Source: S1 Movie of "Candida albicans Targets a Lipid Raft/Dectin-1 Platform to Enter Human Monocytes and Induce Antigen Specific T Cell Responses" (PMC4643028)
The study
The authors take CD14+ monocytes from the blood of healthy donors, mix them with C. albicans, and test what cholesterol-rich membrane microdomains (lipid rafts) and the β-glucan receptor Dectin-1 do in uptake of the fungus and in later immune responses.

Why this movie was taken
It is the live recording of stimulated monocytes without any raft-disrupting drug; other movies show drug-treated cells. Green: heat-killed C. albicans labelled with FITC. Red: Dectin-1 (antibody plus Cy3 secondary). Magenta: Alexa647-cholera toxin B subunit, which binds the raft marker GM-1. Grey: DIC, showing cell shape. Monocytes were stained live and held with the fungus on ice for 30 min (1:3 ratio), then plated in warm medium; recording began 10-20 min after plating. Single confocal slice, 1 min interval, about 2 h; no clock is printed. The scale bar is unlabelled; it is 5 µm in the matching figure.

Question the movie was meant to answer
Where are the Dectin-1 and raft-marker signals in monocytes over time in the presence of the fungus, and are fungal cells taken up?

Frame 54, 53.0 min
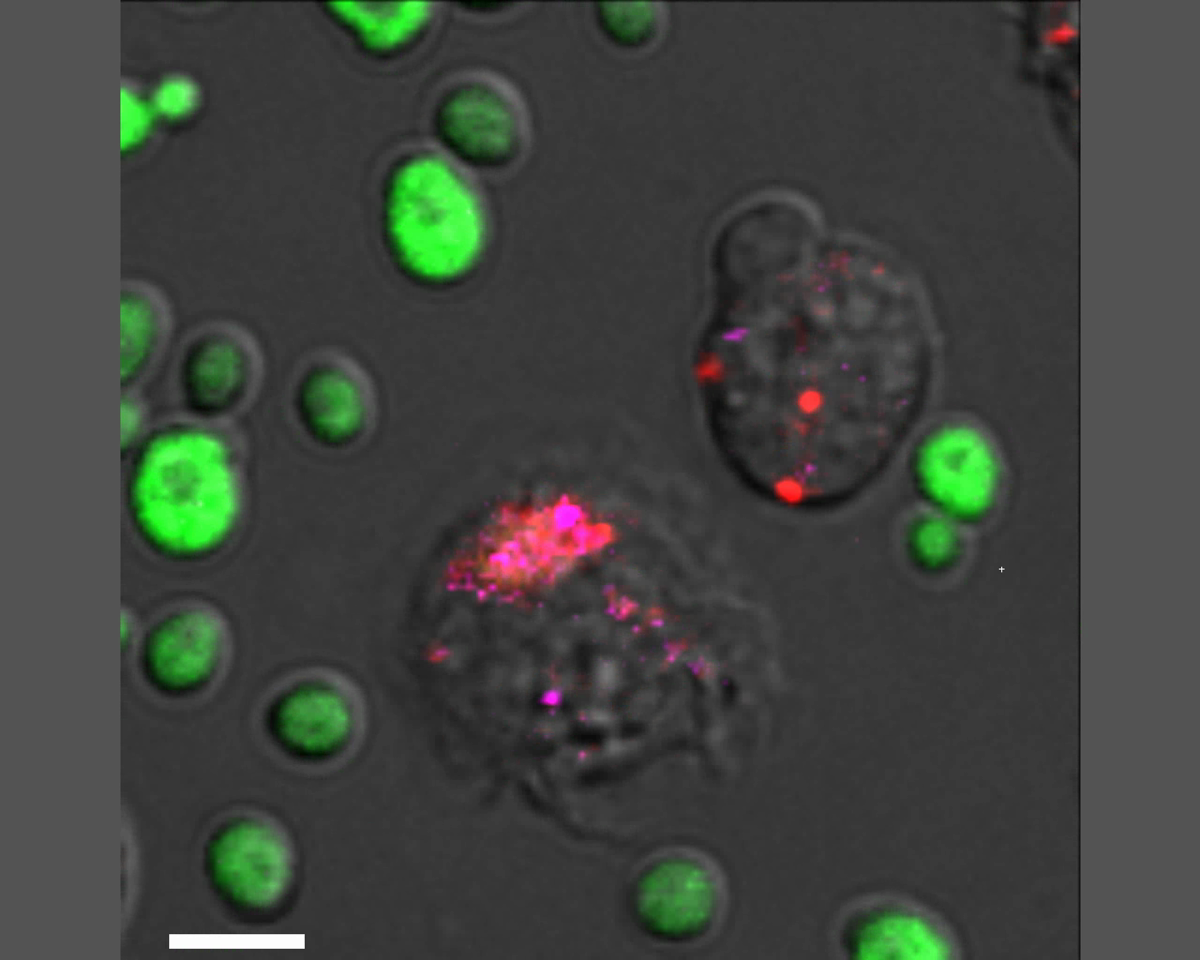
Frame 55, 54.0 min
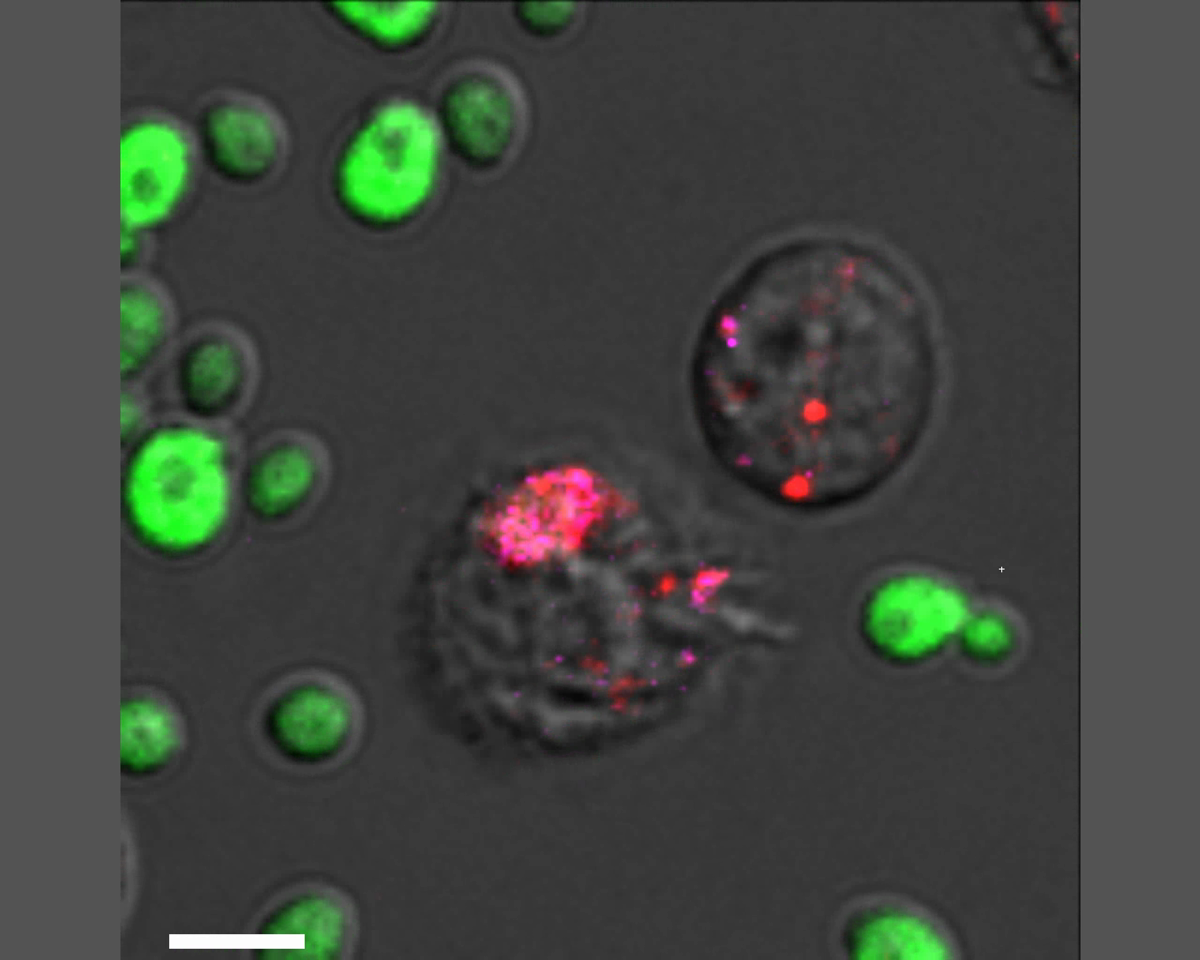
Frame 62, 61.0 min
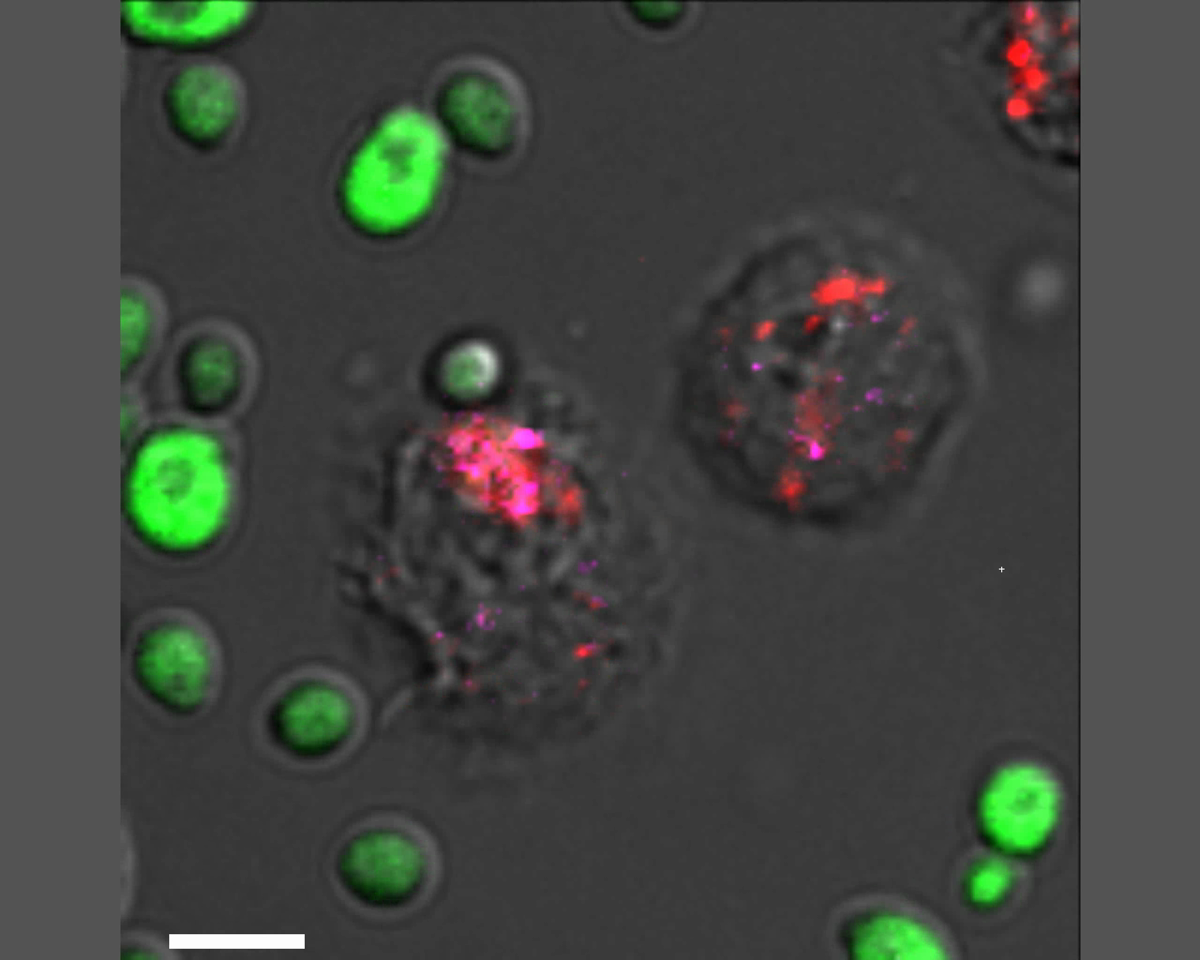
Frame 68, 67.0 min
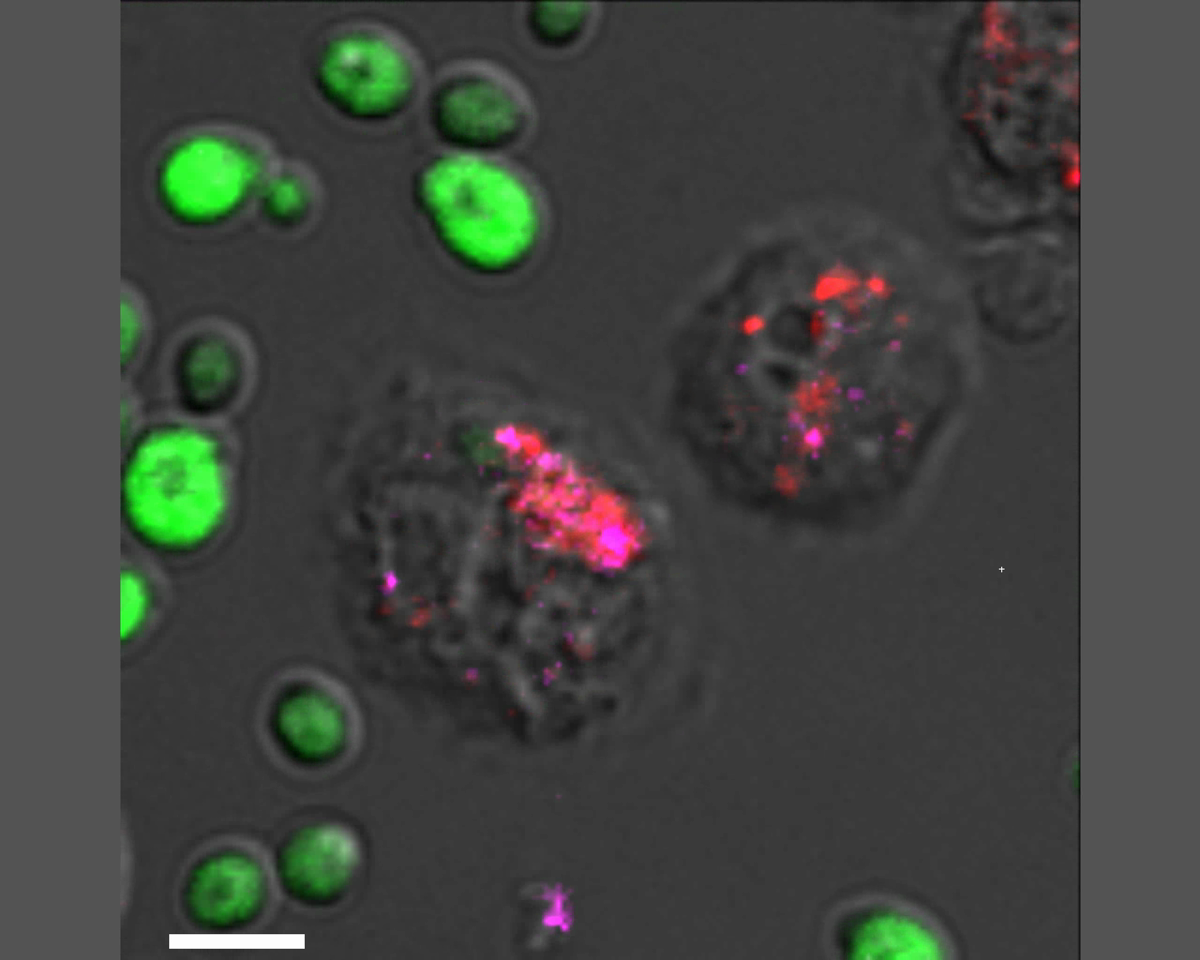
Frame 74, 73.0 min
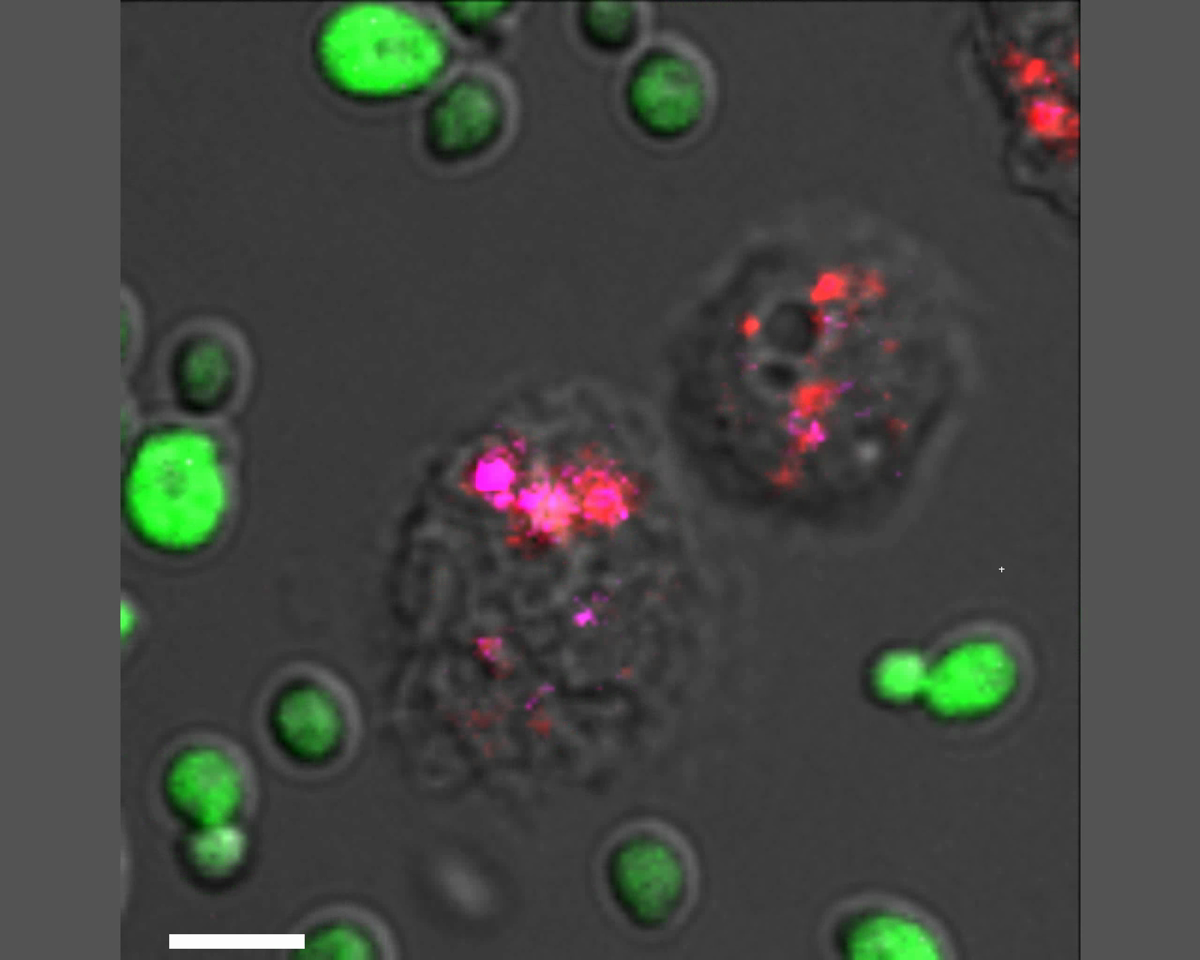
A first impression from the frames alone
After blebbing, the neighbour becomes almost static for about an hour: recovery, arrest or lytic-type death?. Seen: this cell ruffles and rearranges its Dectin-1 patches every few minutes until about 50 min. It then makes large smooth blebs (51-53 min), turns smooth and round (54), and flattens into a wide, faint disc by 57-61. From about 64 min to the end its position, vacuole-like bodies and Dectin-1 pattern look nearly the same in every frame, while the central cell keeps ruffling. My notes called this recovery. Inference: the order balloon bleb, rounding, flattened disc, frozen contents also fits lytic death (pyroptosis- or necrosis-like) or cytoskeletal arrest. Established knowledge: monocytes can activate inflammasomes in response to Candida or β-glucan, but dye and laser stress are equally possible. Against death: the cell keeps a defined outline, and new curved folds show at its margin at 118 min, though a neighbouring structure could produce these.

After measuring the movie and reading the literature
Monocyte without visible yeast blebs, smooths and freezes
In the two-hour control movie, one immune cell with no visible yeast inside contracts, throws out balloon-like bulges, turns smooth and then barely changes for the last hour, which looks like cell death, though no test of death was made and the cause is unknown.

No death marker was recorded, and this is one cell (1 of the 2 monocytes in view; 1 of 8 measured in three movies). Death, its pathway and its cause are therefore inferred, not shown.

What is seen is clear. For 48 minutes the neighbour ruffles and rearranges about as fast as the central, phagocytosing cell: after one minute its DIC texture is almost unrelated (correlation 0.15-0.19; central 0.19-0.23). At frames 49-51 the body contracts inside a thin ruffled collar, at 52-54 it puts out large smooth balloons, at 55 it is a smooth oval, and from 57 it is fainter. Interior correlation climbs from 0.20 to 0.92 between frames 55 and 61. Whole-cell values then stay at 0.84-0.89 for DIC and 0.91-0.95 for Dectin-1, near a stuck yeast (0.91-0.98), while the central cell stays at 0.09-0.18 for DIC. No frames are repeated.

Several results limit the claim. The cell is not wholly frozen: correlation falls to 0.67 over 10 minutes and 0.08 over 40, vacuole-like bodies enlarge, and red signal rises and later fades. Its radius after the event (about 6.3-6.6 um) exceeds the smooth stage (5.75 um) but not the earlier ruffled cell (6.0-6.7 um), so net swelling is not shown. The late fold shifts once and does not ruffle.

The order of events still fits lytic-type death with an attached corpse best (about 70%). In mouse macrophages movement stops when the membrane becomes permeable, balloons form at loss of integrity, and organelles remain in the corpse. A living, arrested cell remains possible (about 25%). Recovery is not supported.

The trigger is untested. No yeast is detected inside by a test that finds the central cell's recent meal but loses it by frame 68; a yeast appears to touch the cell at frame 24, and the budding yeast arrives only after blebbing starts. Heat-killed Candida was the negative control in macrophage pyroptosis imaging. Laser, dye or handling stress is plausible, although the equally exposed central cell keeps moving.

Neither drug movie repeats the transition (0 of 6 measured cells); one S3 cell was already still at the start and looks different. Fig 3B stops at 21 minutes, before the event, and the passages read describe only the engulfing cell. This is one unreported case of a known kind of behaviour, and a caution about the cells' condition in the recording.

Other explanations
1. Living but arrested or tightly spread cell: about 25%. For: outline and attachment persist, no net swelling, slow change continues. Against: interior texture also stops; a spread, moving cell in S2 scores lag-1 0.15; nothing resumes in an hour.
2. Focus shift, drift or repeated frames: under 5%. Against: no duplicates, central cell decorrelated in the same frames, stuck yeast constant. Slow focus change may add to the late contrast changes and background rise (58 to 73).
3. Apoptosis with secondary necrosis, within the death reading: perhaps one in ten. Against: no fragmentation, few large blebs, a few minutes in all.
Trigger: untested, no control separates these, and I do not rank them firmly. Light, dye or handling stress (three laser lines at 1-min intervals) seems likelier than yeast-driven inflammasome death. Against light: the central cell in the same field survives. Against yeast: none seen inside, contact brief, and heat-killed Candida was the negative control in macrophage pyroptosis imaging (PMC4888881). Poly-lysine can cause THP-1 pyroptosis (PMC8951213) but is stated only for the immunofluorescence wells.

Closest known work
Nearest: PMC5682879 (opened by passages): in mouse macrophages movement stops and swelling begins when gasdermin pores open. Same: abrupt arrest around bulging. Differs: dye proof and bacterial trigger there; here no dye, no net swelling, human monocyte. What is left as new is only one unreported cell in this setting.
PMC6294780 (opened by passages): smooth rounding and balloon blebs at membrane failure; differs in cell and trigger.
PMC10611922 (opened by passages): organelles stay in pyroptotic corpses; compatible with the fixed patches.
PMC4888881 (opened by passages): live imaging of Candida-driven pyroptosis; heat-killed Candida is the negative control.
PMC8951213 (opened by passages): poly-lysine and THP-1 pyroptosis; coating not stated for this movie.
PMC5537352, PMC10639122 (abstracts only): IL-1beta release by human monocytes by routes separate from pyroptosis. PMC6453965 (abstract only): exposed but uninfected macrophages.

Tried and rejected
- Whole-cell segmentation merged the neighbour with the central cell (a check crashed), so those areas are unused; radial outlines in the free sector were used.
- Yeast inside the neighbour: green-minus-blue count is 0 in every fifth frame from 1 to 116; the maximum over all 119 frames is 1342 px at frame 2, when a yeast lies close. Other frames were not printed singly. The same test finds the central cell's ingested yeast (2022 px at frame 13, 397 at 40) but loses it by 68 (11 px), so an old or off-plane yeast is not excluded.
- Budding yeast as the trigger of blebbing: it comes near at 53-54, after blebs appear at 52.
- Long-lag registration failed at frame 108 and was not used.
- Third monocyte at the top right edge stays decorrelated (0.03-0.13) but is cut by the border; not counted.
- Untestable here: membrane integrity, caspase activity, light dose, yeast dependence.

